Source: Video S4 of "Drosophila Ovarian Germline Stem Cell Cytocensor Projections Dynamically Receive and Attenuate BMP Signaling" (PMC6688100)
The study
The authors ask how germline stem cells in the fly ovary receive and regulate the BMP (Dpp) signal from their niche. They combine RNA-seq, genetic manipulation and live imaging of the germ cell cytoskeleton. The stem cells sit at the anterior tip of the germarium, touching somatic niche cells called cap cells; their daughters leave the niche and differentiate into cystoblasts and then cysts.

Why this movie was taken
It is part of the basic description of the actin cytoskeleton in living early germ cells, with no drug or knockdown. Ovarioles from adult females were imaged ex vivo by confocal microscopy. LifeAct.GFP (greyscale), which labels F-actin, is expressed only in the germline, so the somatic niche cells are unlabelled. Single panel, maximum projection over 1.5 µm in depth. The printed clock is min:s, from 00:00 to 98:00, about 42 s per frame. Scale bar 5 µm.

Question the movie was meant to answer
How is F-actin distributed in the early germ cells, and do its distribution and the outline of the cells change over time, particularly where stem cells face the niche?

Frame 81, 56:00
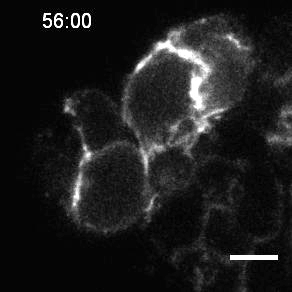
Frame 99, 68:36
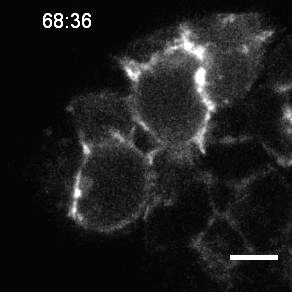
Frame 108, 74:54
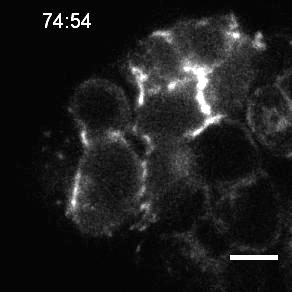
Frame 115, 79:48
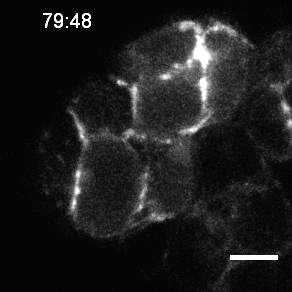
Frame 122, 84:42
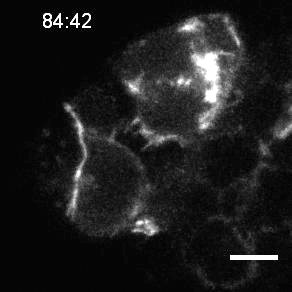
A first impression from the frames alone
One niche-facing cell loses most of its outer-face actin, including the end spot, rounds up, then regains the whole line, while its neighbour's band never leaves. Seen: a bright spot marks the far end of this cell's outer face from 00:00 to about 61:36. By 68:36-78:24 the spot is weak or absent, actin remains only near the kink, and the cell looks round (74:54, 75:36). A continuous bright line about 5 µm long is back by 84:00-84:42. The adjoining band stays in place throughout. Inference: the cell may partly peel off the niche and re-anchor within about 20 minutes, so attachment could be reversible and set separately for each stem cell. The cell's outline also changes, so its far end may simply have left the 1.5 µm slab.

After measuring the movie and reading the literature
Neighbouring stem cells shift their border beside niche
In one fly ovary, one stem cell's bright actin spot beside the niche dimmed to less than half for about 15 minutes while its neighbour's edge advanced about 2 µm; the bright line that followed may belong to that neighbour, and the movie cannot show that any cell let go of the niche.

The decisive tests cannot be run on the published files: cap cells and cell membranes are unlabelled and deeper slices are missing. What follows is one event in one germarium, not seen in two others.

Two germline stem cells lie side by side on the niche. GSC1 has a strong actin band; dimmer GSC2 has a bright spot at the far end of its face. The first reader saw GSC2 lose this actin, round up and regain it, and suggested reversible detachment.

The dimming is real. The spot averages 165 for the first 40 minutes, 69 between 65:48 and 77:00, and 133-156 later. Its minimum is 0.31 of its early median, against 0.76 for the lowest earlier frame. GSC1's band stays, though about 15% dimmer. But the spot never quite vanishes, and the later line is no simple return: mid-face actin was 60-82 before, 47 at the minimum, 133 at 80-90 min and 97 at the end.

Two observations change the reading. First, a ruffled bright crest between the cells moves about 2.4 µm towards GSC2's end, GSC1's own margin follows by about 1.8 µm, and both partly return. At 81-83 min GSC1 ends in a wedge between two bright lines, the outer being the supposedly regained one. Second, mmc6 shows the same germarium at another depth. As GSC2's interior turns diffuse in the main slab, as in a grazing section, it almost disappears from mmc6. GSC2 therefore moved or changed shape in depth relative to these slabs.

I think GSC2 partly left the slab while GSC1 advanced, and that the new line is at least partly GSC1's (about 55%). Several results count against this. The authors leave the line unshaded beside GSC2 in Fig 2Cii. GSC1's sheet in mmc6 overlies the line but was already there, and tracking it found no clear advance. A patch inside GSC1 weakened, so some depth shift of GSC1 is possible. A depth effect alone is thus a serious rival (about 25%). Peeling and re-anchoring is unsupported but not excluded (about 8%). Mitosis is unlikely: the dividing cell in mmc8 looks quite different.

The source paper describes GSC lamellipodia over niche cells and prints this germarium at 84:42 as Fig 2Cii. In the passages and figures opened it does not describe the preceding dimming or border shift. Unequal niche contact between neighbours is known from fixed clones over weeks. What remains new is a single fast example, with cause and contact untested. The authors' full stack, or two cells labelled in different colours, would decide it.

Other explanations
1. Depth effect only: GSC2, perhaps with part of GSC1, tilts or shifts relative to the slab and niche-facing actin does not really change (about 25%). For: GSC2's zone goes dark in mmc6 as it turns diffuse in main; mmc6's spot falls with main's, 115±26 to 37±11; mmc6 shows no clear sheet advance; patch ratio falls. Against as full account: stationary band edge, ruffled crest, overshoot of the line.
2. First reader's reading, GSC2 peels off and re-anchors (about 8%). For: the spot fades in both published depths, so it did not simply move into mmc6's slab. Against: residual spot and near-kink actin; the new line rises from the GSC1 side. Untestable without cap cell label and deeper slices.
3. GSC2's own actin remodels while it stays attached (about 10%). For: authors' colouring. Against: the wedge of GSC1 between the lines.
4. Mitotic rounding as in Video S5 (1% or less): the mmc8 cell enlarges, has a uniform bright cortex and divides; GSC2 does not by 98:00.
5. Whole-field drift, bleaching or scaling alone (about 1%): checks.

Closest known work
Nearest: PMC6688100 (source, opened): same germarium; GSC1's lamellipodium and the bright-line still are shown. Left as new: only the time course, dimming of GSC2's spot with a shift of the border between two GSCs, in one event.
PMC4270478 (opened in passages): fixed mosaic germaria; low-Notch GSCs have larger niche contact (17 vs 13 µm²), more E-cadherin, and outcompete neighbours over weeks. Same theme of unequal contact; differs in being genetic, fixed and slow.
PMC7941016 (opened in passages): same group's protocol; waves of cortical F-actin with blebbing in differentiating cysts; warns of samples moving out of focus. Not a GSC niche face.
PMC12415295 (opened in passages): cytonemes and lamellipodia-like projections; niche recolonisation over days by dedifferentiating cells. Not wild-type GSCs over minutes.
PMC8489027 (opened in passages): live GSC spectrosome and centrosome dynamics; passages read describe no GSC detaching and re-anchoring.
PMC4084627 (abstract only): competition for the follicle stem cell niche.

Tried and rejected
Bleaching, saturation, repeats, splices: rejected. mmc6 as a projection containing the main slab: rejected, 25-37% of bright main pixels are dark in mmc6. Whole-field z drift: rejected as sufficient, not excluded as a contributor (patch ratio). Crest as a proxy for the cell border: partly wrong; a separate margin measure gave 1.8 rather than 2.4 µm and lagged the crest. Advance of GSC1's sheet in mmc6: not found. Frame lag between main and mmc6: uninformative. Mitosis: rejected. Repeat in mmc5: not found. Searches for GSC reattachment, niche competition and GSC lamellipodia found no matching live result, covering only titles and abstracts of open papers.

